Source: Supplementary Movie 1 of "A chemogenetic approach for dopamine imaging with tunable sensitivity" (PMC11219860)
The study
The authors test whether DETQ, a positive allosteric modulator of the human dopamine D1 receptor, can be used to tune dLight1.3b, a fluorescent dopamine sensor built from that receptor.

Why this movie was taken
It tests the approach in culture. HEK293T "sniffer cells" stably expressing dLight1.3b (green, brighter when it binds dopamine) were plated on primary mouse midbrain neurons grown on astrocytes. Dopaminergic neurons express tdTomato (magenta); this is a static overlay image, so it cannot change. Left: confocal timelapse. Right: 3D ΔF/F0 heatmap made from the same timelapse; height and colour give ΔF/F0, axis 0 to 0.4. The perfused solution is printed top left: saline, 4-AP (potassium channel blocker that raises neuronal excitability, 250 µM) or 4-AP + DETQ (200 nM). Images were acquired every 600 ms; the printed clock runs 00:00 to 10:23, apparently min:s although labelled "s". The heatmap is 220.2 µm per side; the bar is labelled 50 µm, and the two scales do not seem to agree.

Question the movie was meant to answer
Does sensor fluorescence differ between perfusion conditions, and if so where, when and for how long?

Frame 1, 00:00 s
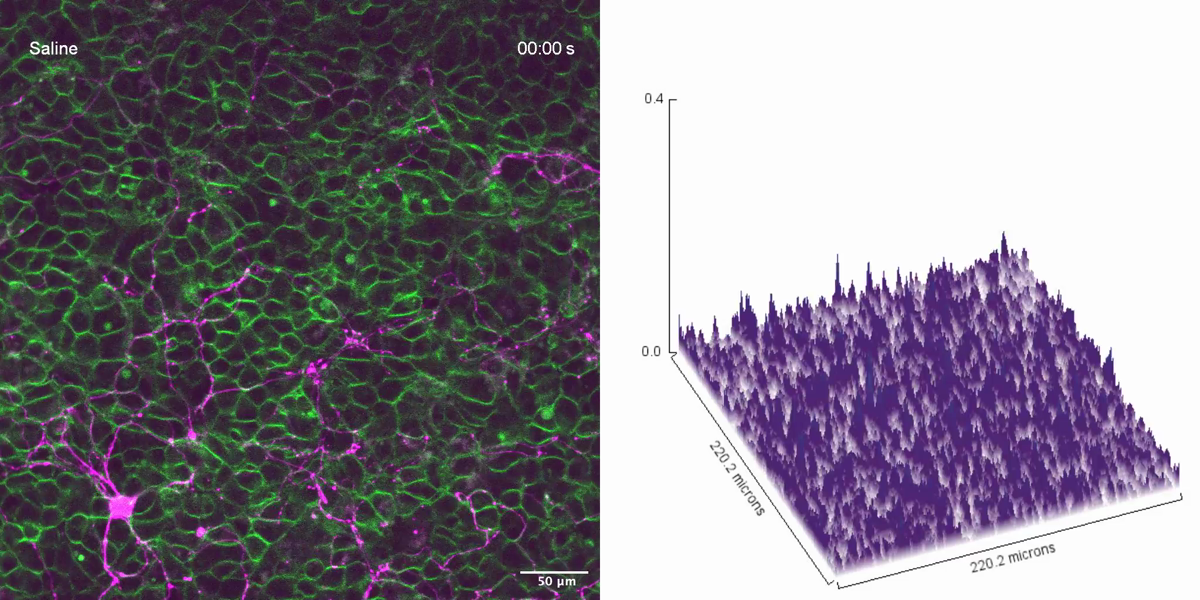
This culture turns dopamine escaping from neurons into light on neighbouring cells. Midbrain dopaminergic neurons, marked by tdTomato, send processes through a packed sheet of HEK293T cells carrying dLight1.3b in their plasma membranes. One large cell body with branching neurites is visible, and thin, beaded processes, probably axons with varicosities, run far from it among the sniffer cells. In other work, action potentials open calcium channels in such varicosities, vesicles release dopamine, and it spreads beyond the release site until diffusion and reuptake by the dopamine transporter clear it. Dopamine binding changes the shape of the sensor's D1 receptor scaffold and brightens its fluorescent protein.

4-AP should prolong action potentials and increase firing and release. DETQ should make the sensor hold dopamine more tightly, so the same release gives a larger, perhaps longer signal. Because DETQ is known to act much more weakly on rodent D1, the mouse neurons' own receptors should be little affected.

In saline, the sensor is at baseline: dLight1.3b outlines the HEK membranes with its resting fluorescence, and ΔF/F0 is low and speckled, with isolated spikes but no broad hill of dopamine. This looks mostly like pixel noise, though weak tonic release cannot be excluded, since any steady dopamine would be absorbed into F0.

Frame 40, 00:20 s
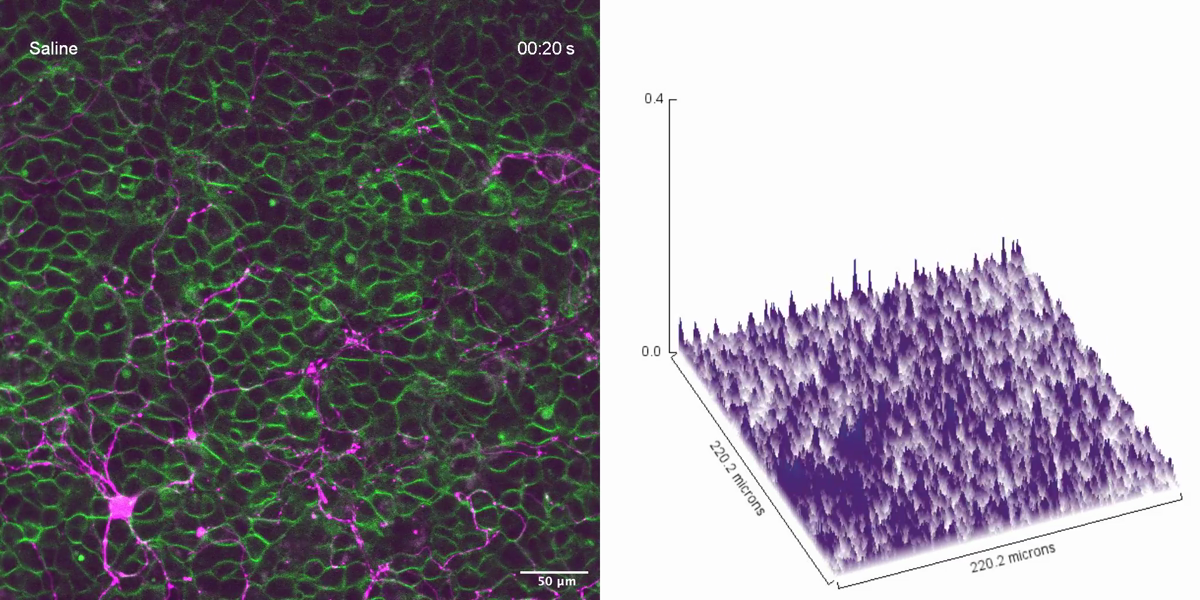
Part of the culture probably releases dopamine spontaneously, even without 4-AP. dLight1.3b begins to brighten at about 00:04 over the sniffer cells among the neurites around and above the large tdTomato-positive cell body. The area stays raised by roughly 0.04 ΔF/F0 through 00:20, and a small group of cells above the cell body flares to about 0.1 near 00:11 and again near 00:18.

Midbrain dopaminergic neurons are known to fire on their own, so bursts could empty vesicles from a few nearby sites faster than diffusion and reuptake clear them. dLight1.3b in sniffer cells releases dopamine with a time constant of about half a second (PMC9187629), so a signal lasting many seconds needs dopamine that lingers or keeps being released. Recurrence at one place argues against pixel noise, and the sheet does not shift, so movement is unlikely. The earlier reading of a baseline that was mostly noise therefore holds for most of the field but not here.

Elsewhere the signal sinks slightly and evenly, probably through bleaching, with no culture-wide dopamine rise.

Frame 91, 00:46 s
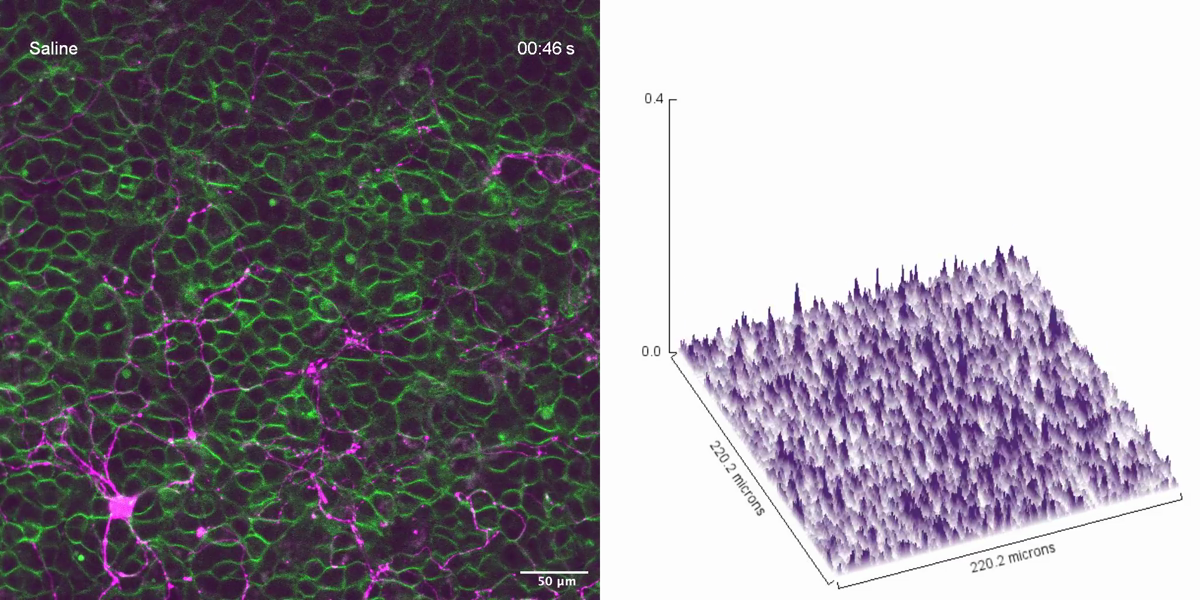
The local dopamine signal drains away and the culture goes quiet. Around the large neuron, dLight1.3b falls to about half its peak by about 00:21 to 00:24, lingers at roughly 0.02 ΔF/F0 until about 00:36, and is level with the rest of the field by about 00:40. No comparable patch appears up to 00:46. Because the sensor itself lets go of dopamine in about half a second, this tail probably reflects sparse continuing release or dopamine still trapped between cells, before diffusion, perfusion and probably reuptake into the axons finish the job. The HEK cells are not expected to take up much dopamine themselves.

Quiet here does not prove that release has stopped. In sniffer cells dLight1.3b is half-saturated only at about 2 µM dopamine (PMC9187629), so weak release could go undetected; this is the gap DETQ is meant to narrow.

Across the rest of the field, ΔF/F0 sinks a little further. Such an even decline suggests bleaching more than a fall in ambient dopamine, though both could contribute. The tall spike near 00:37 is narrow and isolated, so probably noise.

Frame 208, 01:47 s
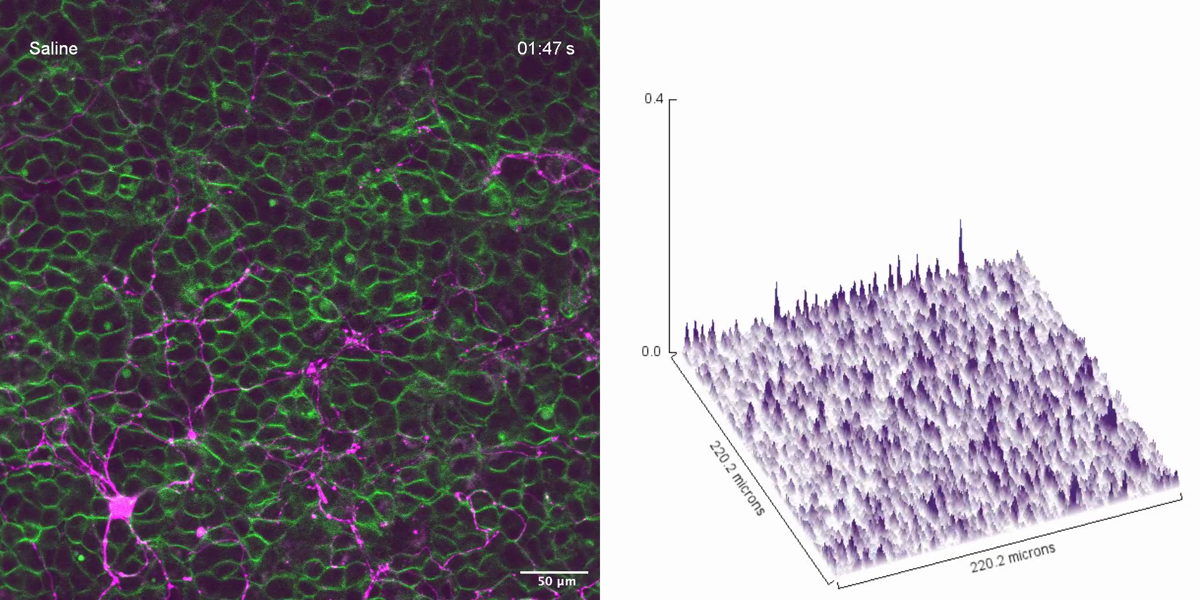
The culture stays nearly silent in saline for another minute, with one brief exception. At about 01:01 dLight1.3b brightens by about 0.15 ΔF/F0 in a small spot beside a tdTomato-positive bead just below the thick process at the upper right. It halves within about 2 s and is gone within about 6 s. This abrupt start and fast decay is what a single release event at one varicosity should look like, though one small event does not prove it. Around the large neuron the earlier patch does not return.

Neurons may still be firing elsewhere, but any dopamine they release stays too brief, too dilute or too local for dLight1.3b to report without DETQ. Spontaneous release therefore looks infrequent and local rather than absent.

The field-wide signal declines smoothly, by about 0.02 ΔF/F0 per minute, which suggests steady bleaching; a slow fall in ambient dopamine cannot be excluded. The sharp spike at 01:47 is narrow and isolated, so probably noise. The sniffer-cell sheet looks intact and stays in place, giving a low, predictable baseline against which to judge 4-AP.

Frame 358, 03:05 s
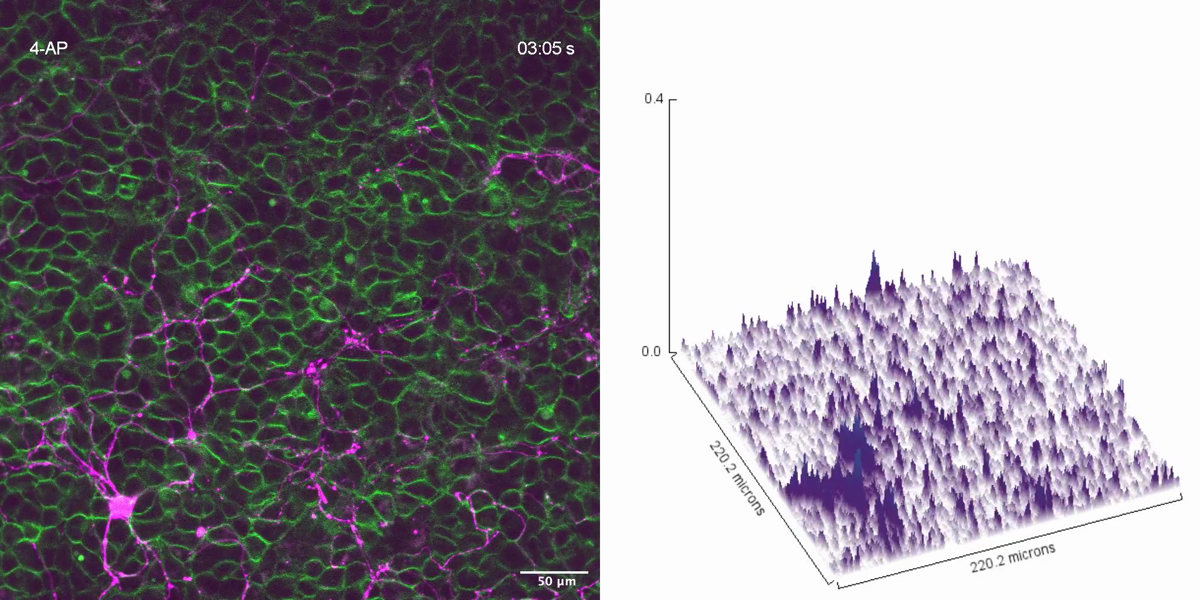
Dopamine release resumes near the large dopaminergic neuron just before the solution changes. dLight1.3b stays at baseline there until about 02:43, steps up over sniffer cells among its neurites at about 02:45 to 02:51, still labelled saline, and eases slightly. The label changes to 4-AP at about 02:57, and the same cells brighten again from about 03:03, locally reaching roughly 0.1 ΔF/F0 by 03:05. This is the area that lit up in the first seconds, so the same release sites are probably active again.

Because the first step precedes the label, it could be another spontaneous burst; the label may also not mark exactly when the drug reaches the cells. The second, larger step could reflect early 4-AP action: blocked potassium channels slow repolarization, more calcium enters the varicosities, and more vesicles fuse. Its size, similar to the earlier saline burst, does not decide between these.

Apart from a brief flash at the bead that fired at about 01:01, most other sniffer cells show no clear rise, so dopamine remains local. The field-wide decline nearly stops as the solution changes, which could be slight ambient dopamine or a change in baseline.

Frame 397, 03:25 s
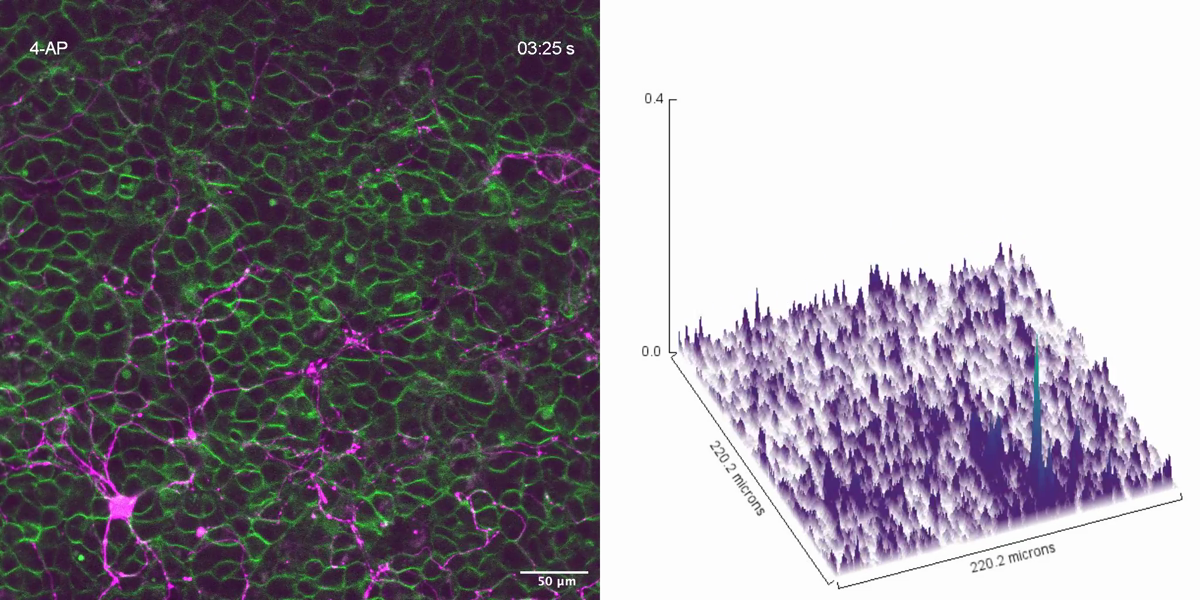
Dopamine release now spreads from one active area to several, which favours a 4-AP effect over the single spontaneous burst still possible in the last note. dLight1.3b near the large neuron peaks at about 03:05 to 03:11, then weakens and flickers. The lower-right region lights up from about 03:12. At 03:18 to 03:19 a steep-sided patch, about two cells wide, erupts on the central beaded tdTomato-positive process, with a peak of roughly 0.2 to 0.25 ΔF/F0 on the heatmap, the largest signal so far. A second, weaker patch a few cells away lights up at the same moment.

These areas lie along beaded processes, the expected position of release varicosities. The near-neuron, lower-right and central areas peak at different times, suggesting that separate axons, or branches, fire semi-independently, while the paired patches at 03:19 probably share one axon; two cells-wide patches starting together are hard to explain by a passing particle. The strong patch roughly halves within 2 s and falls to about a third within 3 s, so its dopamine is probably diluted and taken up quickly. The needle-like peak at 03:25 is ambiguous, though it sits on raised neighbours. Most of the far field remains near baseline.

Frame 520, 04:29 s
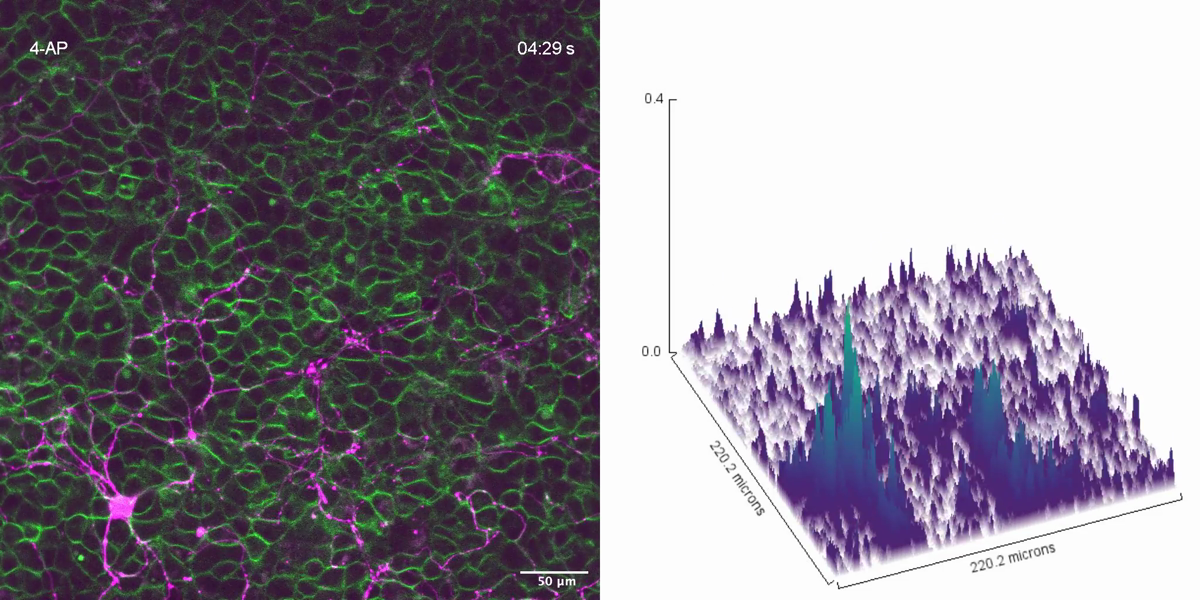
Under 4-AP, dopamine release has become repeated at fixed sites, but in two different styles. Near the large neuron, dLight1.3b climbs from a low level at 03:25 to a broad hill by about 03:38 and then stays raised, reaching roughly 0.25 ΔF/F0 locally at 04:29. The saline episode was weaker and faded within half a minute, so this persistence strengthens the case for a 4-AP effect. Prolonged spikes and repeated firing probably deliver dopamine faster than diffusion and reuptake remove it.

The central beaded process instead fires separate pulses: its sniffer cells jump abruptly every few seconds and fall most of the way back each time. These pulses bear no fixed relation to the small fluctuations near the neuron, which fits separate axons firing semi-independently. A smaller patch near the central one pulses with it, probably on the same axon.

A third source appears at about 04:09, when sniffer cells along the whole thick tdTomato-positive process at the upper right brighten together by about 0.09 ΔF/F0 and fade with a time constant of about 2 s. That process therefore releases dopamine, but rarely.

The rest of the far field stays near baseline, so dopamine reaches detectable levels only around active sites. A whole-field focus shift would not explain this pattern.

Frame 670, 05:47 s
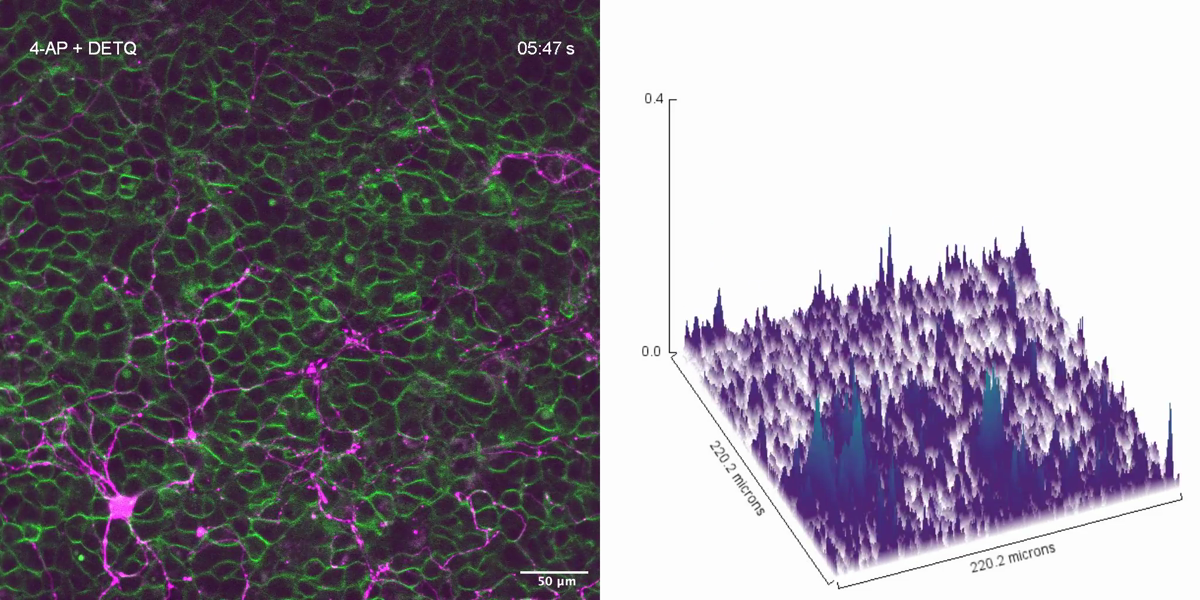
Under 4-AP, dopamine release continues at the same sites, with the balance shifting between them. Near the large neuron, dLight1.3b eases from its 04:29 maximum to a lower but steady hill by about 05:00. The central process keeps pulsing every few seconds, with strong pulses around 04:42, 04:50 and 05:08 that have little echo near the neuron, and the signal falls most of the way back between them. At about 05:00 the upper-right process fires again, weakly, and its signal again fades with a time constant of about 2 s. Separate axons or branches therefore appear to keep their own rhythms. The lower level near the neuron might reflect vesicle depletion, autoreceptor inhibition or slower firing.

The label changes to 4-AP + DETQ at about 05:33, when both main sites are fairly low. By 05:47 the central site has pulsed again and the near-neuron hill is barely changed, all within the range seen under 4-AP. The far field has not risen; it drops slightly around the solution change. No clear DETQ effect is visible yet, perhaps because the drug is still washing in and reaching the sensor.

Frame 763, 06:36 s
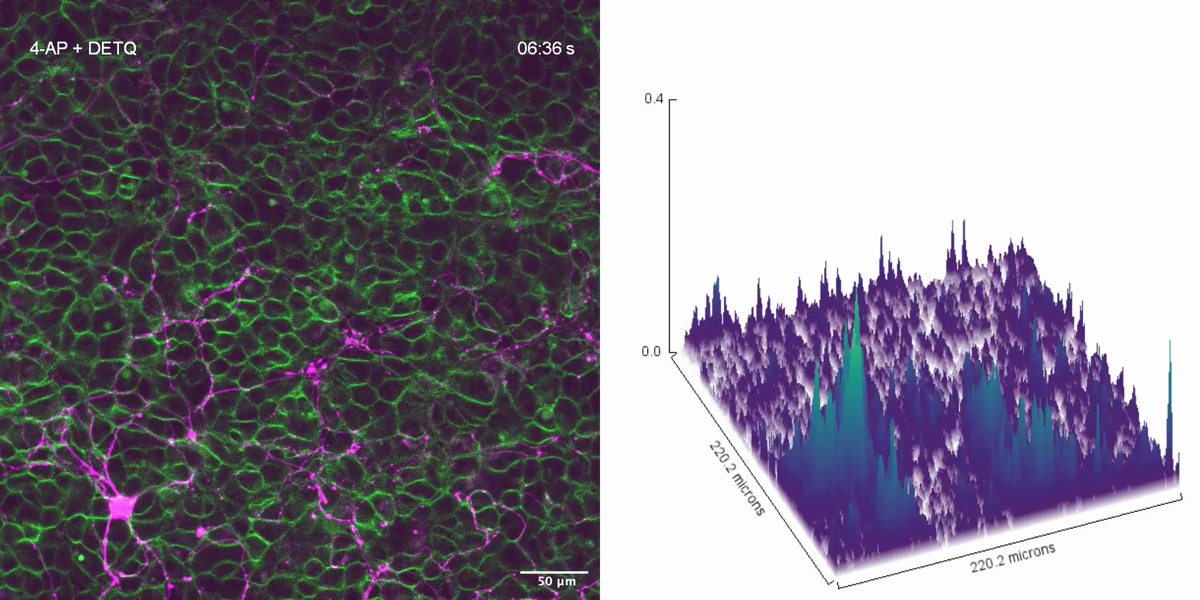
DETQ is probably beginning to act on the sensor, roughly half a minute after its label appeared: the same sites now give a stronger, wider signal. At about 05:53 the upper-right process fires another pulse, which still fades as fast as under 4-AP alone, so the drug has probably not yet taken hold there. Near the large neuron, dLight1.3b starts climbing at about 05:55 and reaches roughly 0.25 ΔF/F0 locally by 06:36; the lower-right region rises too, clearly from about 06:10.

The central process keeps pulsing, with a peak of about 0.3 near 06:20. Its pulses come about as often and step up about as much as before, but from about 06:15 the signal no longer falls back so far between them, so the floor under the pulses more than doubles. This is what tighter, longer dopamine binding should produce: each pulse is still fading when the next arrives. Dopamine lingering longer outside the cells could do the same.

A stronger 4-AP-driven release episode could also raise the signal, and DETQ does not report release itself, but unchanged pulses on a rising floor fit it less well. The far field stops falling and starts a slow, even rise at about 06:05 to 06:10; diluted dopamine, a weak effect of DETQ on the sensor by itself, or baseline drift could each explain this.

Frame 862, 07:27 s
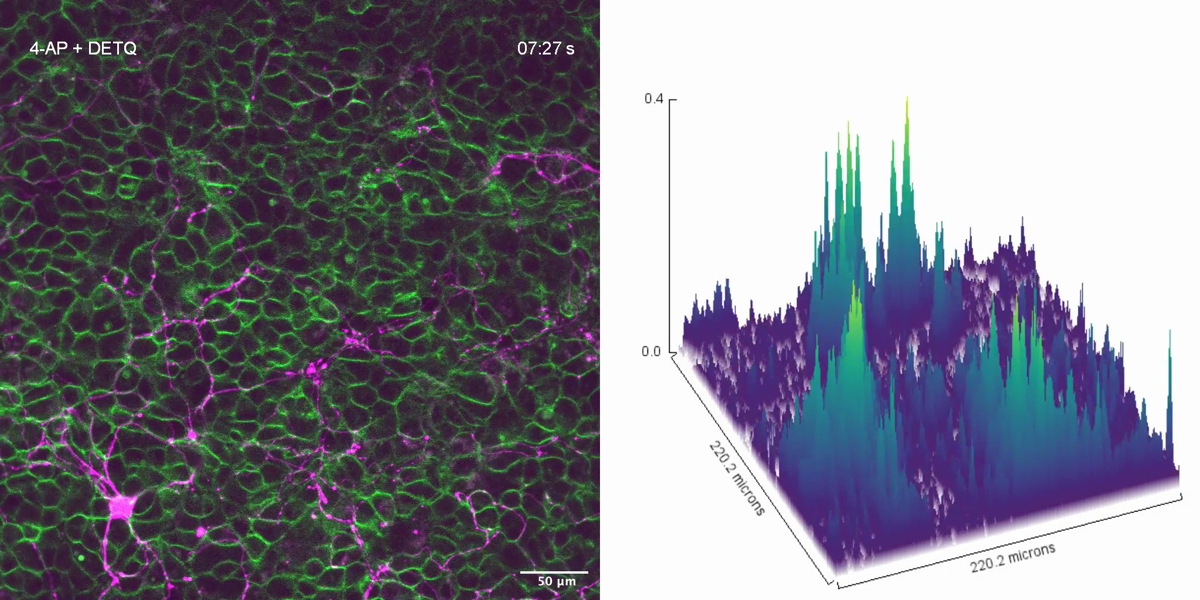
A previously silent arbor releases dopamine in the upper part of the culture. At 06:59 several groups of sniffer cells, strung along thin tdTomato-positive processes, brighten together within less than 2 s; the brightest reaches about 0.7 ΔF/F0. The signal then decays, with a time constant of about 5 s at the brightest group and longer at others, to a low remnant, and at 07:27 the same groups fire together again, somewhat more weakly at the brightest spot. The simultaneous start suggests one branching axon, or axons driven together, firing a brief volley.

These cells showed no step above noise in saline or 4-AP. With a sensor about five- to sixfold less sensitive, the size of DETQ's effect on dopamine affinity at human D1 (PMC5193077), such a volley would still have been visible, so this release is probably newly recruited rather than merely unmasked, perhaps by longer 4-AP exposure.

The older sites behave differently. The near-neuron hill and the lower-right region climb steadily through 07:27, and the central process keeps pulsing on a floor that keeps rising. Pulses now outlast the gaps between them, which fits dLight1.3b releasing dopamine more slowly under DETQ. Higher, wider hills and raised ground between sites strengthen the case for sensitization, but the upper sites do not.

